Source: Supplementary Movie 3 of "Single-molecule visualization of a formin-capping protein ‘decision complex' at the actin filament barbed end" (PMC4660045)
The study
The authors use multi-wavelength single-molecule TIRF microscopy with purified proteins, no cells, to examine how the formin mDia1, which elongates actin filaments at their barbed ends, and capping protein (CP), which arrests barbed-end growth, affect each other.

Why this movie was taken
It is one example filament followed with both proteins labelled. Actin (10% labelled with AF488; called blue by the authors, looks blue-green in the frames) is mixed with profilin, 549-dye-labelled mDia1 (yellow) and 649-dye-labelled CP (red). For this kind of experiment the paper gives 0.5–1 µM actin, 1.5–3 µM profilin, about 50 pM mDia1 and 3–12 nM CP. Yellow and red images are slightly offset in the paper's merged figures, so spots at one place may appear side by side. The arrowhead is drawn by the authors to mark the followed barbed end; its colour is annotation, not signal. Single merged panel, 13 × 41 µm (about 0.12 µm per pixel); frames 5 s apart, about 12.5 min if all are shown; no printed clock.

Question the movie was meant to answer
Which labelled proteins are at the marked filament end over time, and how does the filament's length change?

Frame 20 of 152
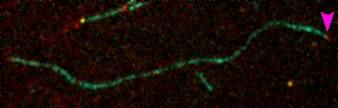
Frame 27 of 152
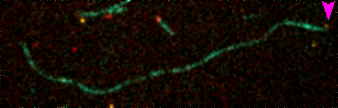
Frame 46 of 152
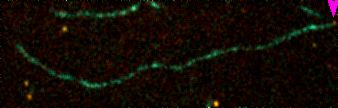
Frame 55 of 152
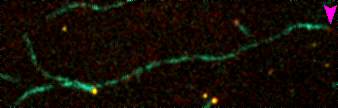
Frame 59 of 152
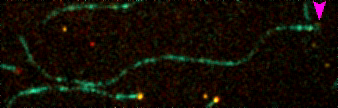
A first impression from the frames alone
MDia1 and CP share one arrested barbed end for about 5.6 min before mDia1 leaves. Frames: growth stops near frame 14-15 as CP signal appears beside mDia1. mDia1 then follows the swinging tip until frame 82, with CP recurring just beyond it. Knowledge: the two proteins were classically treated as mutually exclusive on an end. The notes cite rates implying a mean shared state near 2 min, so this lasts longer, though one long event is not improbable for an exponential lifetime. Inference: some ends may hold both proteins in a more stable arrangement, or CP exchanged unseen during its intermittent signal.

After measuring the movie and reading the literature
Formin and capping protein share a stalled end
On the one filament followed here, the formin and the capping protein sit together on a stalled actin end for about five and a half minutes before the formin slides away, which is the paper's own headline result and a typical duration for the 171 complexes the authors timed.

The formin mDia1 rides on growing actin ends; capping protein (CP) stops growth. The reader saw both on one stopped end for about 5.6 minutes, then loss of mDia1, and asked whether so long a stay means a specially stable arrangement or hidden CP exchange.

Two tests those ideas need could not be run: a one- against two-exponential fit of individual lifetimes, and a CP washout. The movie's filtered red signal is also weak. It is intermittent, not cleanly zero before frame 15, and faint after frame 82, so continuous CP rests on the authors' unfiltered trace.

The event, one of one followed here, is real. The filament grows at 0.26 um/s until about frame 14 and then holds at about 41 um. A bright actin mark 2.4 um behind the tip keeps its distance within 3 pixels to the end. In frames 15-82 yellow mDia1 and red CP follow the swinging tip: 27.9 and 19.8 grey levels, against 6.7 and 3.8 with tip positions shuffled. Local red contrast rises from 4-5 before to 12-17 in the shared phase. mDia1 leaves the tip at frame 83, and a yellow spot then lies further back on the filament, above the 99th percentile of other frames in 4 of 4 frames 84-87. It probably slid.

Movies 4 and 5 repeat the state (2 of 2 measured, 3 periods: 115, 220 and 120 s), with regrowth in Movie 5 when CP leaves. Movie 2, without CP, lacks it.

This is the paper's headline 'decision complex'. Fig. 3b plots this very filament, with both proteins at the end from about 70 to 400 s.

The stay is not unusual. Across 171 complexes the fitted lifetime was 359 s, so 39% should last at least 340 s. With shorter published means the chance is 6-14%. One plotted lifetime of 171, near 2,430 s, stands apart: too little for a second state, and irrelevant to this event.

Exchange of CP is unlikely. The authors' trace never returns to baseline, rebinding should take 290-1,150 s, and no growth restarts. Exchange within one frame is not excluded, nor is a gap on an end that failed to regrow.

So the observation stands, and its general reading is the published one. Special stability and exchange are not supported. Seen: both labels at one end, arrest, mDia1 loss. Untested here: true co-binding, a single CP throughout, and why mDia1 leaves.

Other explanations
1. A second, more stable shared state (about 3% for this event). Needed test: one against two exponentials on individual lifetimes with censoring. It cannot be run, as the lifetimes are not available. For: one isolated lifetime near 2,430 s of 171 in Fig. 5a (chance 0.6% for a 235 s decay read by eye, 18% for 359 s); the plotted points also run below the fitted curve at 200-500 s. Against: about 6 of 171 lie beyond 870 s where 4.2 are expected for 235 s; equal means for the two exits (199 and 171 s); mono-exponential kinetics in the companion paper.

2. Unseen CP exchange (about 2%). Needed test: CP washout, not possible here. For: red in the movie drops below threshold for up to 15-25 s, and Fig. 3b has one dip to about 0.5. Against: that trace never reaches baseline; rebinding to a formin-bound end should take about 290-1,150 s, and formin-only ends usually regrow, yet none is seen. Not excluded: exchange faster than a frame, or a gap on an end that failed to regrow (12 of 36 in the paper; text gives 34%).

3. Intermittency as biology rather than display filtering and noise: unlikely (about 5%), inferred from Methods and Fig. 3b.

4. Chance overlap with surface-stuck spots: against, signals are lost on shuffling tip positions.

5. mDia1 bleached at frame 83 rather than leaving the end: against, yellow spots along the filament in 4 of 4 frames 84-87. Supp. Fig. 4a allows some bleaching (0.0009 +/- 0.0009 per s). A different mDia1 landing by chance is not excluded.

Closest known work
PMC4660045 (source, full text opened): the identical event; nothing is left as new except that this filament's mDia1 appears to leave by sliding, a behaviour the paper already reports for 43% of 63 events.
PMC4660058 (companion, passages opened): CP and mDia1 in a ternary complex, mono-exponential dissociation, 6.3e-3 and 2.0e-3 per s (mean about 120 s); unlabelled kinetics under flow.
PMC10326068 (passages opened): labelled mDia1 and CP, mean 149 +/- 12 s, n=110; shortened by twinfilin.
PMC11117073: title and abstract only.

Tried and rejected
First length trace took the wrong pointed end; the constrained trace still fails in about 6 frames, so the actin-mark kymograph carries the arrest. Tip tracker was wrong before frame 10; recentred on the mDia1 spot in a check. First red measure did not separate before from after; replaced by local contrast, which separates the shared phase from before but leaves late CP weak. Whole-field red excess did not separate phases in the main movie (43 and 48) because unrelated spots dominate. Lifetime heterogeneity was judged by eye from Fig. 5a only.

